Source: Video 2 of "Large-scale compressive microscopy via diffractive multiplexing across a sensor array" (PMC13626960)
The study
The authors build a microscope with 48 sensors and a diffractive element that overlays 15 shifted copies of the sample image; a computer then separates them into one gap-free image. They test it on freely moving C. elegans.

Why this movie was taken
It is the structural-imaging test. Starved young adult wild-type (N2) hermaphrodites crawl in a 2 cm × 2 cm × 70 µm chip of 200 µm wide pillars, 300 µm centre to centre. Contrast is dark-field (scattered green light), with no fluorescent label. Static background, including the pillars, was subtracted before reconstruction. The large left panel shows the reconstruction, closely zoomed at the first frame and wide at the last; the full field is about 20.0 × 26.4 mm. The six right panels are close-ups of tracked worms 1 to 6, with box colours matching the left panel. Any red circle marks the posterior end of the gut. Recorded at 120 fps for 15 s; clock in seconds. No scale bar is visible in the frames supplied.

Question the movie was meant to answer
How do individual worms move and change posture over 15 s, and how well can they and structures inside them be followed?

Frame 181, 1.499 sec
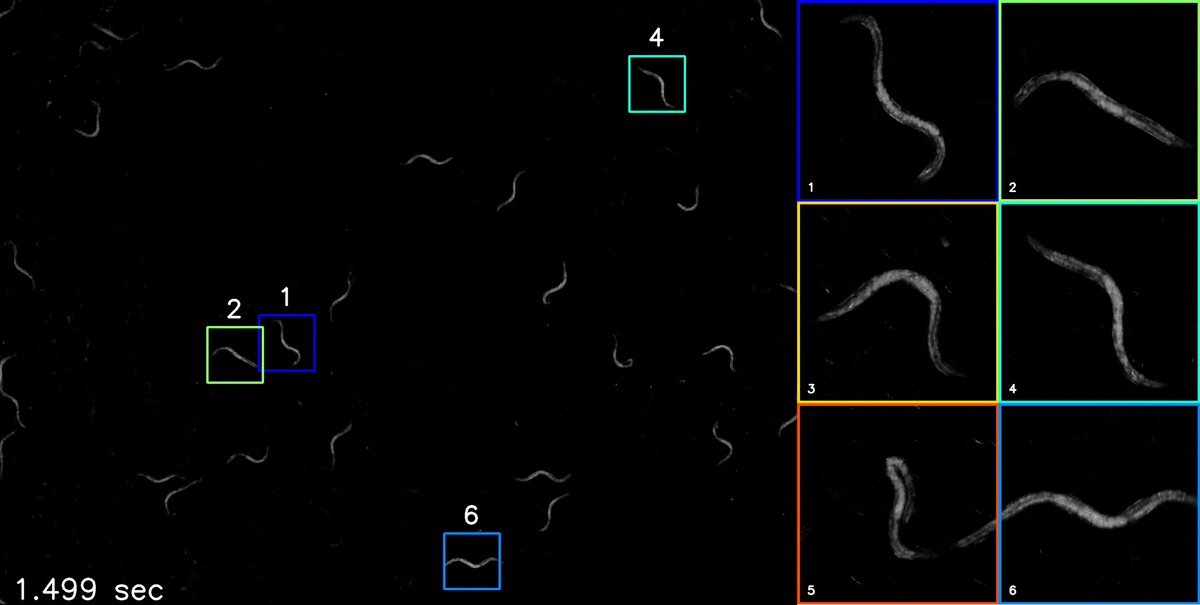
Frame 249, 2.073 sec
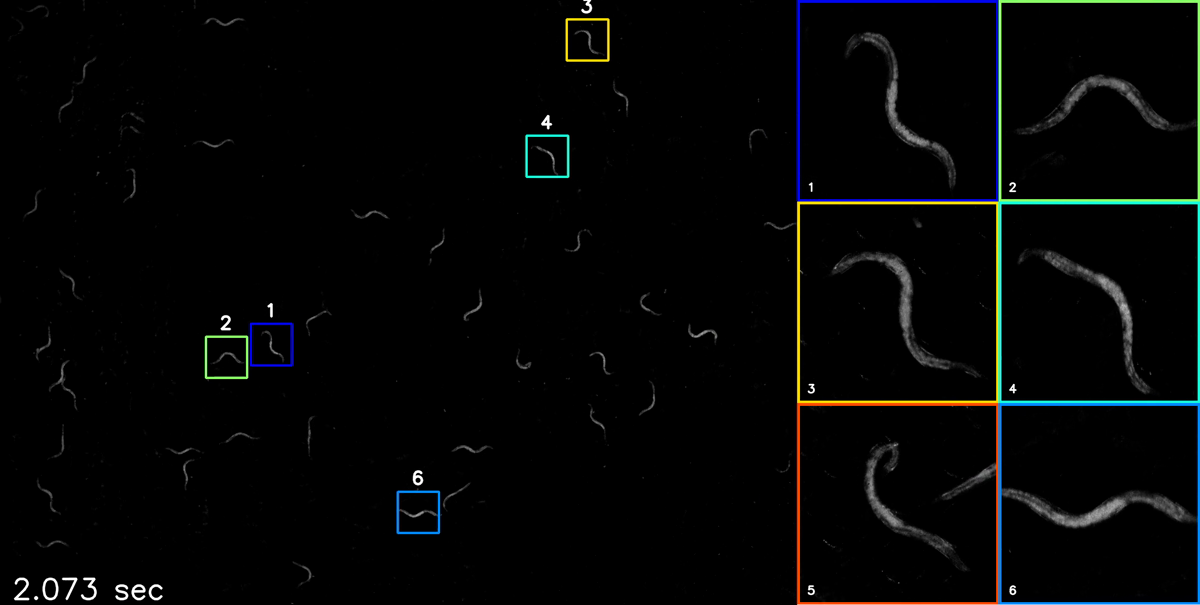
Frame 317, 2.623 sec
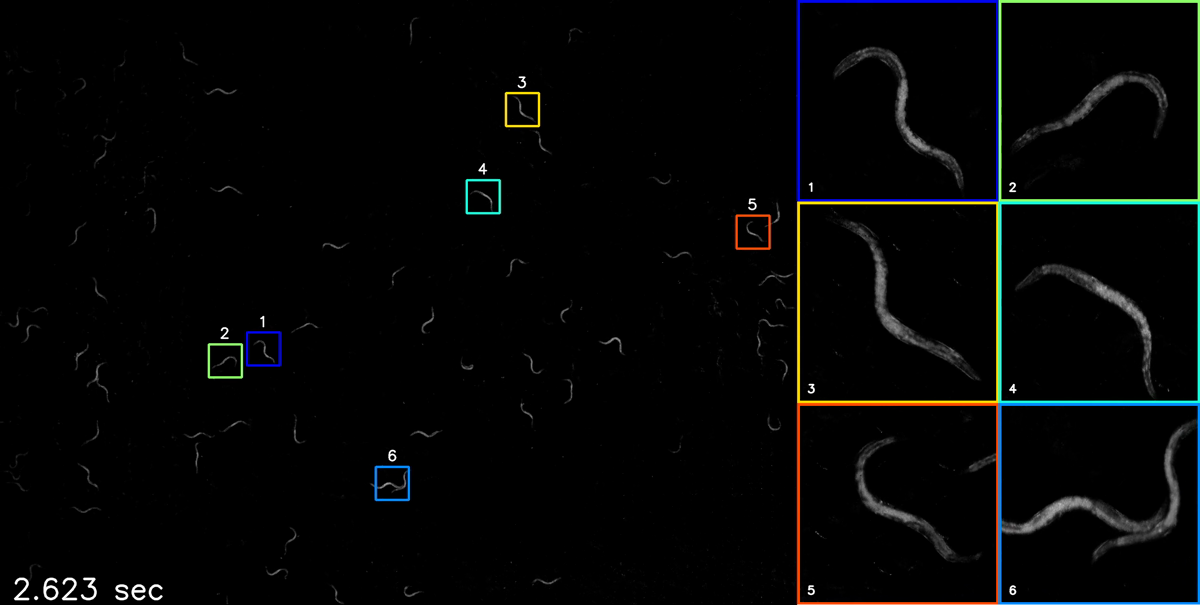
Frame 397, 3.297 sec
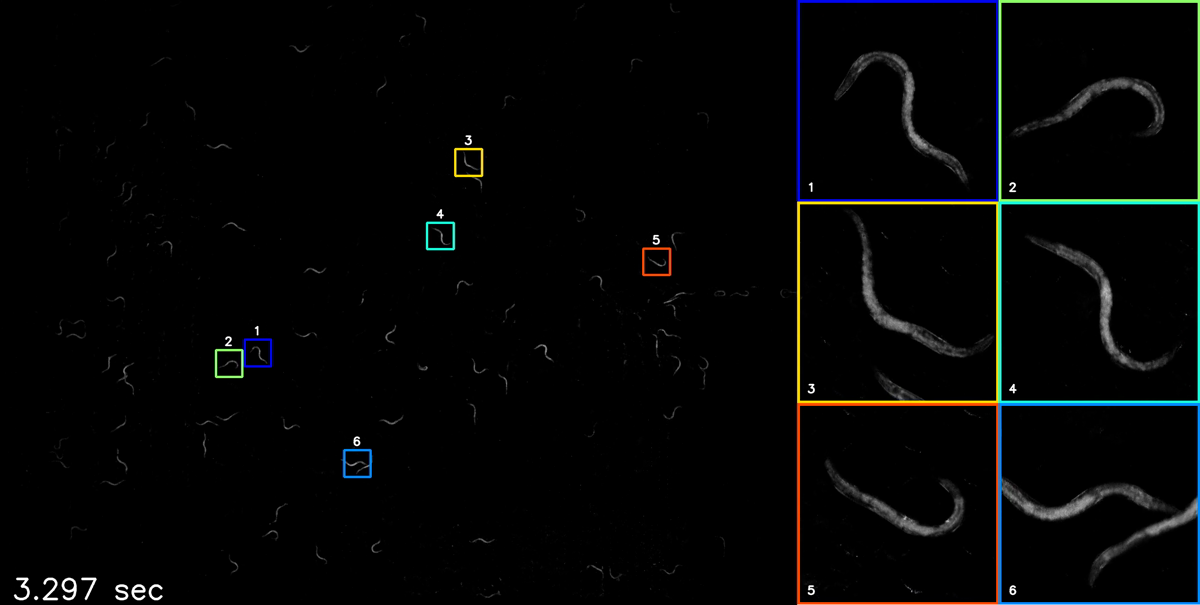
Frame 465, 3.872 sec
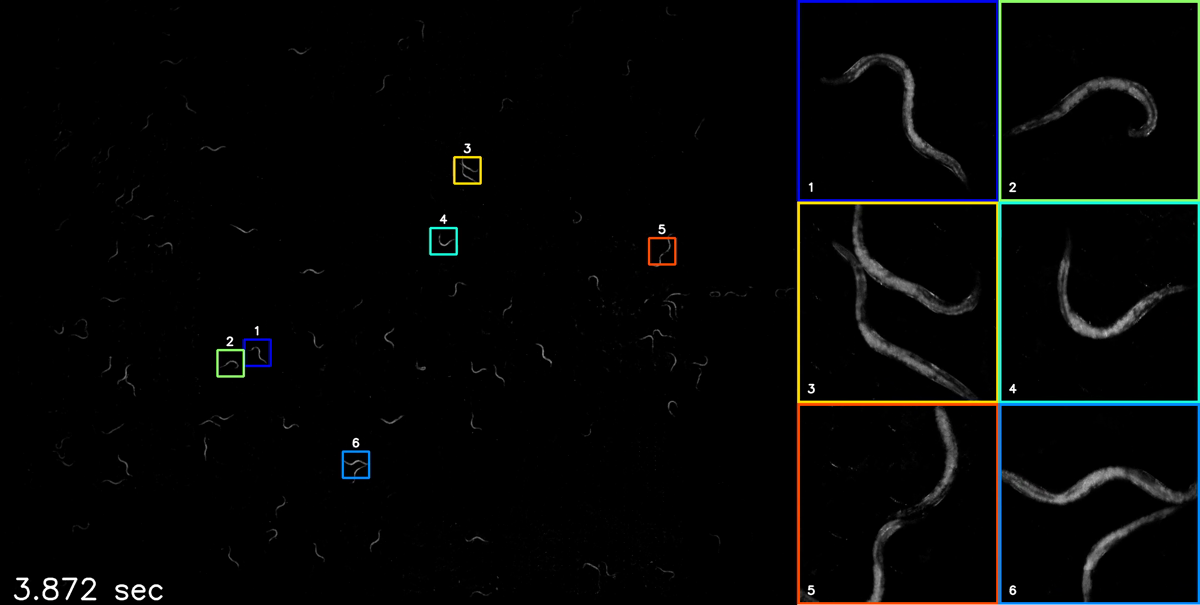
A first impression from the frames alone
Straight bodies recur at a few angles, perhaps exposing the hidden corridors. Seen: near-straight postures lie, by eye, at about 25-35 degrees either side of horizontal: worm 2 descending at frame 154 and rising at 719, worm 4 rising around 616-719 and descending at 1797. Worm 3's L-shape joins a near-vertical arm to one descending at a similar tilt. Established geometry: with 200 µm pillars at 300 µm centres, a millimetre-long straight body can fit only along certain lattice rows. Inference: two mirrored tilts plus vertical would fit a triangular array with corridors 60 degrees apart, so worm posture could reveal lattice orientation even after the pillars were subtracted. Straightening before or after a change of direction may then reflect entry into a corridor as well as loss of muscle drive. The angles are eyeballed from few examples.

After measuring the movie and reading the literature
Straight worm bodies reveal the erased pillar rows
In a chip whose pillars were digitally removed from the picture, all 14 straight-worm tracks inside the array lay along one of three directions 60 degrees apart, midway between rows of the invisible pillars.

A worm squeezed among pillars can lie straight only where there is a clear lane. The first reader guessed from a few postures that straight bodies mark such lanes, although the pillars had been subtracted. Within this one recording, measurement bears that out. What could not be done: no pillar image is supplied to compare with, no second movie shows whole bodies, and why worms straighten was not tested.

The named postures lie near the stated angles. In the close-ups, 98 of 98 straight 478 um segments fall within 10 degrees of a lattice axis, but they come from only four of six worms and just one is near vertical. The whole field is the better sample. Of 16 tracks with straight bodies at least 725 um long, 14 fit an axis, all three axes being used. The two misses lie beyond the right edge of the array, in the inlet and edge zone where the lattice signal disappears. With a looser definition of straight, weaving worms enter and the peaks shift.

Position is the stronger test. Trails away from the tracked-worm boxes yield a triangular lattice with rows at 30, 90 and 150 degrees; turning it by 2.5 degrees or more ruins the fit. Refitting its position without each worm's neighbourhood, all 14 fitting tracks lie between rows, where half would by chance. Its scale agrees with the published spacing and field. The raw video shows the same body angles, so reconstruction did not create them. A second chip shows a lattice in the same orientation; its pharynx angles show no six-fold order, on too few tracks to judge.

The likely cause is geometry: 260 um rows of 200 um pillars leave 60 um lanes (dimensions; the mechanism is inferred). The paper states the hexagonal array and its legend says worms move around pillars; Figs 3 and 4 could not be opened. Park et al. already showed a square post array directing worms. What remains new is a measured hexagonal case and a way to calibrate a subtracted lattice, both largely expected.

A further reading is less secure: over two seconds, 30 of 41 fast-moving tracks travel mainly along the axes where they must weave, and 6 along lanes. This weakens to 18 against 13 at four seconds and 4 against 4 at seven, the null model is unstable, and two tracks in the other chip went the other way.

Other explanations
1. Pixel, sensor or reconstruction artefact: about 1%. Peaks are 60, not 90, degrees apart, appear in raw data and at two magnifications, and vanish as a lattice outside the array.

2. Few-worm coincidence: <2%. For it: the longest close-up segments come from 4 worms. Against: 14 of 14 in-array tracks fit both angle and position. Some tracks could be one worm seen twice (e.g. tracks 42 and 97 lie close together).

3. Square array: excluded by three 60-degree axes; Methods says hexagonal.

4. Flow or wall alignment: about 1%. It would not give three axes plus mid-row position.

5. Inflections of weaving worms: explains part of the 144 um signal, not bodies >=725 um.

6. Loss of muscle drive as the trigger for straightening: cannot tell; compatible with lanes.

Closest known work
Nearest opened: PMC2430527 (Park et al. 2008; passages). Same: C. elegans in a periodic post array weaves along a set lattice direction (the diagonal) when spacing suits its wavelength. Differs: square array, 300 um posts; no straight-body angles and no recovery of hidden posts in the passages read. It says a hexagonal array 'presumably' does not support its enhanced locomotion.

PMC7530743 (NemaLife; passages): square pillar arrays change amplitude, wavelength and speed; orientation relative to the lattice not reported in passages read.

PMC3391229 (passages): curvature model of crawling, suggests extension to pillar arrays; no lattice data.

PMC12831010 (centipedes in hexagonal and square post lattices): abstract opening only, not opened.

Majmudar et al. 2012, cited in PMC3391229, was searched for and not found, so unchecked.

Left as new: the measured angles and mid-row positions of straight worms in a hexagonal array, and use of trails to calibrate a subtracted lattice. Both are expected from geometry.

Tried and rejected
- Loose width filter in the wide view put peaks near 0/60/120 (49 tracks); it admits weaving worms, and tightening restores 30/90/150. The result therefore depends on a strict definition of straight.
- Pharynx orientation as a replicate: too few tracks (a check crashed).
- Rotated lattice as null: fit collapsed.
- Random-walk null for travel: unstable.
- The permutation p printed as 0.0 in a check is not used, because windows are not independent.
- Travel preference as a lasting habit: not supported at 4-7 s.
- Straightening on lane entry: not tested.

